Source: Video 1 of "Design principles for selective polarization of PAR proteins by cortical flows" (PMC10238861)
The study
The authors track individual PAR protein molecules and clusters at the cortex of living one-cell C. elegans embryos, and compare their motion with that of the underlying actomyosin cortex, to ask what determines how these proteins are distributed during polarization.

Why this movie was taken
It looks at PAR-3(Δ69–82), made from the endogenous par-3 locus with a small deletion in the CR1 oligomerization domain, so that it is oligomerization-defective. The protein carries a HaloTag, sparsely labelled with a fluorescent Halo ligand (probably JF549) so that single molecules can be seen as spots. One greyscale panel, near-TIRF view of the cortex of one embryo; myosin is not shown. For such single-molecule analysis, imaging was at the onset of symmetry breaking, with 25 ms exposures at about 100 ms intervals; the exact interval between frames in this file is not certain (caption: playback 200×). No clock is printed and the embryo's orientation is not stated. Scale bar 10 µm.

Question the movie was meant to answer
How do individual molecules of oligomerization-defective PAR-3 behave at the cortex, and does their motion have any preferred direction?

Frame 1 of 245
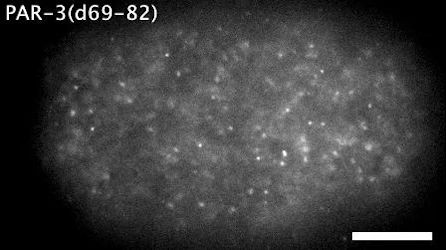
The one-cell worm embryo polarizes by moving the anterior PAR proteins, PAR-3 with PAR-6 and aPKC, into its anterior half. In wild-type zygotes, the sperm centrosome locally weakens contractility at the future posterior, and the actomyosin cortex flows away from it. PAR-3 binds the inner face of the plasma membrane and oligomerizes through its CR1 domain. Oligomers have many membrane contacts, so they stay bound longer than monomers [PMC11383301] and should drag more against the cortex, and clusters are known to travel anteriorly with the flow. The deletion here removes that self-assembly, which asks whether single PAR-3 molecules still reach the membrane, how long they stay, and whether flow biases their motion or they simply diffuse.

At this moment the mutant protein does reach the cortex: scattered spots lie along nearly the whole long axis, with no obvious cap at either end. Sparse labelling means these spots sample the PAR-3 pool, so their density is not its total amount. Each image appears to average about five successive exposures, roughly half a second. The sharp points are therefore probably molecules that stayed put for most of that time, while the softer patches and haze could be molecules diffusing within it, or cytoplasmic or out-of-focus protein. A few brighter spots could be neighbouring molecules or residual assemblies. One frame cannot reveal direction, and myosin is unseen, so flow itself cannot be judged here.

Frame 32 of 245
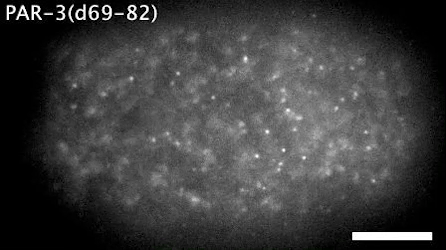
PAR-3(Δ69–82) at the cortex now separates into two behaviours, a nearly stationary population and a fast-changing one. Near mid-cell, several sharp spots stay recognisable throughout, shifting by only about 0.6 µm or less, so losing CR1-mediated assembly does not make every molecule diffuse freely. These could be single molecules held by the membrane or cortical scaffold, or residual small assemblies; brightness here cannot decide. Their persistence supports the earlier reading of the sharp points.

Around them, softer patches rearrange from one sampled moment to the next, probably fast-diffusing or out-of-focus protein. Some spots also vanish and others appear: one toward the cell's middle is lost early, which could be unbinding or bleaching, and new ones probably arrive by binding or by lateral movement.

The persistent spots share no clear displacement along the long axis. At roughly 100 ms per frame this is only about 3 s, when slow flow would carry cortex-bound molecules only a few tenths of a micron, so flow is not ruled out.

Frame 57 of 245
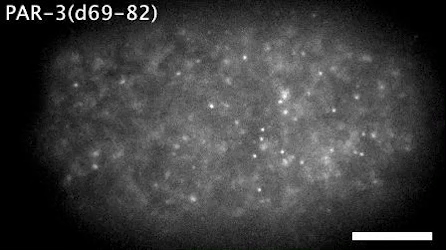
The slow PAR-3(Δ69–82) population now shows a first hint of directed motion. Several mid-cell spots remain bound throughout and creep the same way along the long axis, leftward, by roughly 0.1–0.6 µm, with one advancing almost steadily. At about 100 ms per frame, that is a few µm per minute or somewhat faster, plausible for cortical flow carrying bound protein. Spots nearer the left end barely move, so whole-embryo drift alone is an unlikely explanation. Still, the shifts are small, some spots also move sideways, and myosin is unseen, so this is only suggestive; if flow is responsible, left would be anterior.

Binding also turns over: near mid-cell, a sharp molecule appears beside a dim one and stays until now, probably a fresh capture from the cytoplasm, while another bright spot to its right fades, by release or bleaching. Soft patches keep reshuffling, and a brief bright group may be overlapping molecules rather than assembly.

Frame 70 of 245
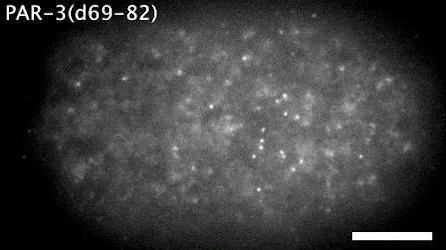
Slow PAR-3(Δ69–82) molecules are mostly staying put while others join and leave the cortex around them. Many mid-cell spots persist throughout, most within about 0.3 µm of where they began. Several edge leftward by only about 0.1 µm, others do not, and some toward the left end shift slightly rightward. The earlier hint of shared leftward motion is therefore not strengthened, although in roughly 1.3 s slow flow would carry bound protein only about 0.1 µm.

Capture is clearer. Below two persistent mid-cell spots, a soft patch gives way early to a sharp spot that then stays, probably a mobile molecule becoming bound. A neighbouring spot similarly gains a lasting partner. Farther right, one spot disappears early and another fades late, by unbinding or bleaching. The bright group noted earlier has resolved into separate spots as its haze cleared, favouring overlapping molecules over one assembly. Sustained binding thus seems possible despite impaired oligomerization, though residual small oligomers remain possible.

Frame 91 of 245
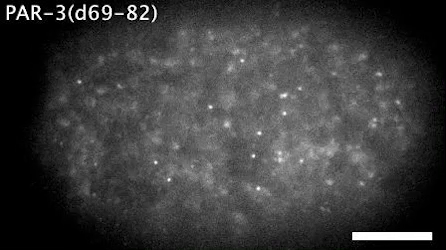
PAR-3(Δ69–82) keeps exchanging at the cortex while several bound molecules hold nearly still. Of three molecules lined up near mid-cell, the lowest disappears first and the middle one late; only the uppermost survives, having crept about 0.4 µm toward the others and to the left. Each loss could be unbinding or bleaching. Toward the left half, a new sharp spot appears about midway and stays put, a likely fresh capture, and another is present by the end.

Two molecules right of mid-cell, initially about 1.1 µm apart, seem to draw together, briefly look like one, then remain about 0.5 µm apart. That is probably lateral movement into proximity; stable association cannot be claimed.

Over roughly 2 s, many mid-cell survivors shift 0–0.5 µm leftward, and one farther right about 0.5 µm, but one near the left end moves about 0.2 µm rightward. The opposite shifts argue against the whole embryo simply sliding; weak or regional flow, with local random motion, fits better.

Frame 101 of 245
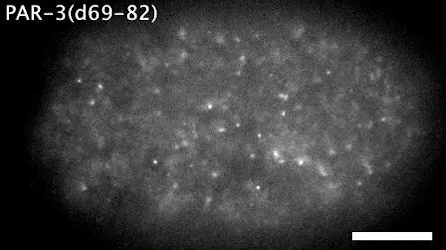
PAR-3(Δ69–82) is mainly turning over at the cortex during this second or so, with little sign of transport. Several bound molecules, including one in the left half and one below mid-cell, shift by only about 0.1 µm, and another near mid-cell moves about 0.2 µm, mostly across the long axis. Their common leftward component is too small to separate flow from jitter or embryo movement.

A softer spot just left of mid-cell wanders nearly 1 µm, both leftward and sideways, as a less tightly held molecule might. One of a pair of sharp molecules in the left half disappears, by unbinding or bleaching, while its partner stays. Near the left end, one molecule fades as another sharpens roughly 2.6 µm away and remains. That jump is probably too fast for membrane diffusion, and a soft patch already lay just beside the new site, so separate loss and capture seem likelier than movement.

Right of mid-cell, a row of spots brightens late. Overlapping arrivals could explain this, but residual small oligomers cannot be excluded.

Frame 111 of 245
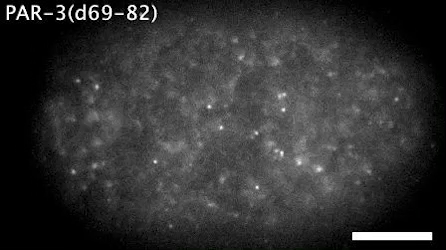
Bound PAR-3(Δ69–82) again stays largely in place while its neighbours exchange, and no shared transport is evident over this roughly 1 s. Two isolated molecules in the left half barely move, whereas one near mid-cell moves about 0.4 µm leftward and sideways, and another to its right moves about 0.5 µm almost purely sideways. Such unequal shifts fit local wandering of molecules or their attachment sites better than uniform flow, though slow flow would be hard to detect here.

One apparent shift may instead be exchange: a mid-cell spot briefly becomes two, then only the upper remains, suggesting one molecule arrived as its neighbour unbound or bleached. The close pair right of mid-cell stays together but changes orientation, so a shared site or residual pairing remains possible. In the brightened row, one bright patch separates into several spots, favouring overlapping molecules there. Near the left end, a sharp spot appears late and remains, probably a new capture.

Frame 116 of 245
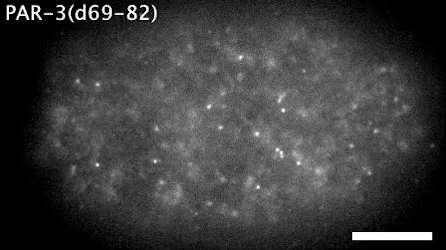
PAR-3(Δ69–82) gains bound molecules in the left half during this roughly half second, while those already held hardly move. About 4 µm above a persistent molecule there, a faint spot appears, strengthens over a few frames and stays, probably a new capture from the cytoplasm. Closer to the left end, a soft, two-part patch gives way to one sharp spot, as if a mobile molecule had become held, although clearing of a neighbour or haze could look the same. The gradual change may partly reflect blending of video frames, so it does not give the binding rate.

Loss continues too: a sharp spot near the left end dims and smears, and the far member of the bright row fades to haze, by release, bleaching or faster motion.

Most mid-cell molecules shift by 0.1 µm or less, without a common direction. Over so short a time, slow flow would move them less than that, so this shows stable attachment but does not test transport.

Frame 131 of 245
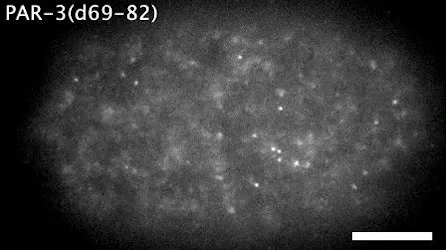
PAR-3(Δ69–82) loses much of its long-held population in the left half while the cortex keeps capturing replacements. Two persistent molecules there vanish at different moments, one after a short hop of about 0.7 µm, as does one near mid-cell, suggesting separate unbinding or bleaching rather than a shared focus change. The capture reported about 4 µm above one of them also proves brief, lost within about a second. Three molecules then appear close together in the upper left half and hold still, probably new bindings; the brightest lies about 5 µm from the closest lost molecule, too far for likely membrane diffusion.

Bound molecules also creep together for the first time. Eleven of twelve bright survivors shift leftward over roughly 1.5 s, typically by about 0.25 µm and at most 0.55 µm, or about 10 µm per minute. The cell's right margin does not follow, so flow carrying bound protein becomes more plausible than embryo drift, although one molecule near the left end also shifts leftward. One upper molecule right of mid-cell moves slightly the other way, so local wandering adds to the shared motion. A softer mid-cell spot instead moves nearly 1 µm sideways, then stops, perhaps becoming more tightly held.

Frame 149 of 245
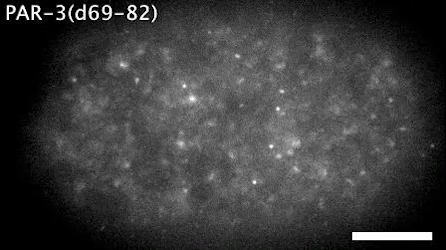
PAR-3(Δ69–82) repopulates the left half of the cortex, while surviving molecules again creep together. One molecule appears in the left half within about half a second and stays bound to the end, probably a fresh capture. Just below it, a diffuse patch contracts into a bright, compact spot, as if mobile protein became held. Its brightness could come from several overlapping molecules or a residual oligomer.

Of the close trio right of mid-cell, only the middle member is lost, partway through. The upper stays sharp and the lowest apparently survives, blurring and shifting about 0.6 µm before it settles. Their unequal fates suggest that these neighbours were not one lasting assembly.

Three mid-cell survivors move about 0.25–0.35 µm leftward over roughly 1.8 s, one almost steadily, and some also shift sideways. Molecules near both ends move leftward too, the one toward the right end by about 0.5 µm. However, a molecule about 2 µm from a creeping one barely moves and one in the left half shifts slightly rightward, so drift of the whole embryo does not explain everything. Leftward flow plus local wandering is plausible, but unproven without myosin.

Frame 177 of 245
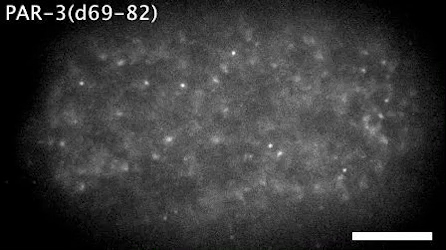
PAR-3(Δ69–82) now shows a wide range of binding times side by side. Two sharp molecules near mid-cell are each caught at only one sampled moment, so they probably stayed put for less than about 1 s. Four others, including the pair right of mid-cell, persist through nearly the whole 2.8 s or so. Three mid-cell molecules are lost at different times, again by release or bleaching; two of them had been held since the movie began, about 16 s. The bright compact spot noted last time dissolves into haze almost immediately, so it was probably a chance gathering of mobile molecules, not stable capture.

Toward the right end, two close neighbours become sharp together, but only the upper remains. Near the left end, a molecule appears and holds still, probably newly bound. In the left half, one molecule is lost while a neighbour about 1.2 µm to its right, already beside it for about a second, stays.

Leftward creep is uneven. The upper mid-cell molecule moves about 0.5 µm, the pair barely moves along the axis, and molecules toward the right end move 0.4–0.8 µm. The cell's right margin stays in place, so regional flow carrying bound protein, with local wandering, fits better than drift of the whole embryo.

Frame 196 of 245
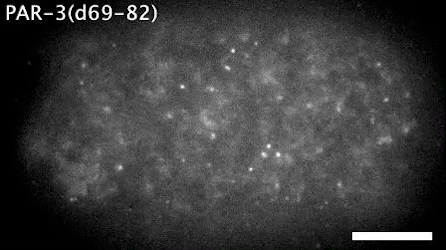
PAR-3(Δ69–82) gains several bound molecules over this roughly 1.9 s, while those already held creep leftward mainly toward the right end. Two new molecules appear beside the long-lived pair right of mid-cell. The lower arrives first and stays put, the nearer sharpens only at the end. Another appears just left of mid-cell and holds. This gathering could be chance or a locally favourable binding region, and does not by itself indicate oligomers.

In the lower left half, a soft patch sharpens into one spot that then makes a quick step of about 0.6 µm leftward and upward before settling, perhaps while still loosely held. Nearby in the upper left half, one sharp molecule is lost. It spreads as it fades, which could be loosening before release, but each image averages about half a second, so loss beside haze could look similar.

The pair moves only about 0.2 µm leftward and the upper mid-cell molecule about 0.3 µm mostly sideways, but three molecules toward the right end shift about 0.4–0.7 µm leftward, and a fourth hardly moves. The cell's right margin stays in place, whereas its left end bulges outward by roughly 1 µm in its lower part. A regional flow combined with a change of cell shape is therefore more likely than the whole embryo sliding.

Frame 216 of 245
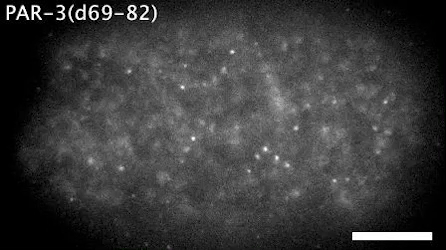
PAR-3(Δ69–82) molecules meet without staying together during this roughly 2 s. In the group right of mid-cell, two neighbours close from about 1 µm to roughly 0.5 µm, nearly merge, then end more than 1 µm apart. That argues against a lasting dimer or shared site, at least for these two, and fits chance encounters within a crowded patch. The lowest group member dims almost to haze and then returns in nearly the same place, so brief dimming need not mean unbinding. A fifth molecule appears at the group's right edge late.

Turnover continues elsewhere. One upper mid-cell molecule softens after holding for over a second, probably loosening, while two sharp molecules appear around mid-cell and remain, likely new captures.

Three traceable group members creep about 0.2–0.5 µm leftward, and two also shift sideways. Yet a molecule left of mid-cell stays fixed and one in the lower left half moves about 0.2 µm rightward, so this fits local wandering or weak regional flow better than uniform transport.

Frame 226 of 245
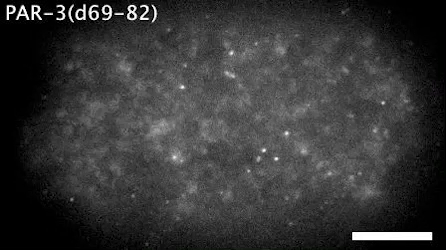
PAR-3(Δ69–82) releases several bound molecules over this roughly 1 s, while the remaining ones barely move. A sharp molecule left of mid-cell vanishes after holding still, as expected for one fluorophore bleaching or one molecule unbinding. The right-edge member of the group right of mid-cell and another molecule in the lower right also disappear at about that time, while one in the lower left half blurs away. Because each image averages about half a second, even an instantaneous loss looks like a short fade, so these differences do not separate bleaching from release. Nearby molecules stay sharp, so a general focus change is unlikely.

Capture continues: in the left half, a soft spot appears about 1 µm from a dim neighbour and sharpens within haze, probably becoming held. Just above the group, one molecule is lost and another appears about 1.3 µm away. Exchange or a fast hop could both explain that.

The remaining group members shift at most about 0.3 µm without a common direction, and one upper left molecule stays fixed. Directed transport is not supported here, though 1 s is too short to exclude slow flow.

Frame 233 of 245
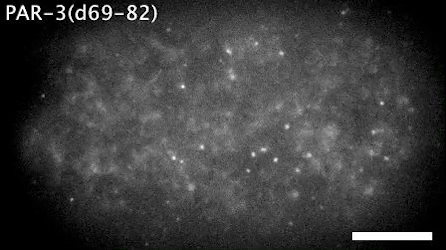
PAR-3(Δ69–82) is mostly gaining bound molecules at the cortex over this roughly 0.7 s, while those already held stay put. Just left of mid-cell, a spot brightens in place over about half a second; the averaging within each image would give an abrupt arrival the same look, so this is simply a likely new binding. Another molecule sharpens from a soft patch in the upper half, and new ones appear near the left end and below the bright haze at lower right. In the left half, the haze clears around the molecule caught earlier and its dim neighbour. Both remain about 1 µm apart, so they are held for at least this interval.

In the group right of mid-cell, three members hold still to within about 0.1 µm. Two others dim, then reappear sharply about 0.8 µm away, one shifted sideways and the other obliquely leftward. A brief loosening and hop, or loss followed by nearby capture, could explain either. An upper mid-cell molecule blurs and shifts about 0.4 µm, mostly leftward, but the interval is too short to show slow flow, so local mobility and exchange account for what is visible.

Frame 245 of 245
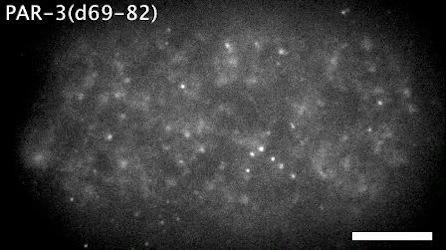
PAR-3(Δ69–82) ends the movie still cycling through short-lived captures, with a slight leftward creep among the molecules that stay. The neighbouring captures in the left half fade one after the other within about half a second, by release or bleaching. Farther left, a soft patch gives way to a bright, sharp spot over the last few frames, probably a mobile molecule becoming held.

In the group right of mid-cell, three survivors creep about 0.1–0.35 µm leftward over roughly 1.2 s, two toward the right end shift about 0.2–0.4 µm the same way, and two molecules appear late beside the group. Above, a softened molecule seems to shift about 0.7 µm rightward, while the long-held upper left molecule stays fixed.

Across the movie, impaired oligomerization still permits cortical binding, from under a second to more than 15 s, alongside more mobile protein. Over a second or two, local mobility and exchange dominate. Over several seconds, molecules at mid-cell and to its right drift leftward at a few µm per minute, while those near the left end do not, and the right margin of the cell stays in place. Regional cortical flow carrying bound protein is the likeliest reading, but without myosin this movie cannot measure coupling to flow.

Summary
PAR-3 normally holds the cortex through many membrane contacts made by CR1-driven oligomers, and anterior-directed cortical flow can then carry it. The deletion weakens that assembly, yet the mutant protein still binds along the whole cortex, with no obvious cap at either end. At about 100 ms per frame, the movie covers roughly 24 s. Each image appears to average about five exposures, or half a second, which smooths every arrival and loss.

Sharp, slow molecules coexist with soft patches that are probably diffusing or out-of-focus protein. Molecules come and go throughout, by binding, unbinding or bleaching. Some last under a second, while several stay for more than 15 s. The left half loses persistent molecules at about 13 s and regains others by 15 s. One molecule of the loose group right of mid-cell stays from about 9 s to the end, while its neighbours change.

The left end of the cell bulges outward by roughly 3 µm in its lower part between about 7 and 20 s, while the right margin stays still.

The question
Largely answered as to direction. Molecules wander and exchange, and over 1–2 s little direction shows. Over longer times, slow molecules just right of mid-cell drift leftward: hardly at all in the first 4 s (about 1 µm per minute), then at about 4–7 µm per minute. Those toward the right end often move as fast or faster, while molecules near the left end show no leftward drift and sometimes move rightward. With the right margin fixed, whole-embryo drift is unlikely, so regional flow carrying even oligomerization-defective protein is the best reading. In the companion movie, wild-type PAR-3 also moves leftward by a similar distance per frame, although its frame interval is not stated. Myosin and orientation are missing here, so coupling to flow remains inferred.

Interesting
1. Some molecules stay about 16 s (frames 1–159), although unbinding of PAR-3 monomers is estimated at about 3 per second [PMC11383301]. A tightly held minority, residual small assemblies or binding to other PAR proteins could explain this. I am confident of the long stays, not of their cause. Stepwise-bleaching counts, two-colour labelling and a membrane-binding mutant would test it.

2. Leftward motion is uneven: fastest toward the right, absent at the left end, where the cell bulges (frames 116–216). The cortex might be compressing toward the left while the cell changes shape; alternatively, more membrane may simply be settling against the glass there. I have moderate confidence in the pattern. Tracking with myosin and a membrane marker, repeated with flow blocked, would distinguish these.

3. Molecules may switch between loose and tight attachment, since some soft patches give way to sharp spots (frames 58, 245) and one new spot steps before settling (frame 190). I have low confidence, because averaging within each image makes simple arrivals and losses look gradual. Unaveraged, faster imaging with two-state tracking would test it.

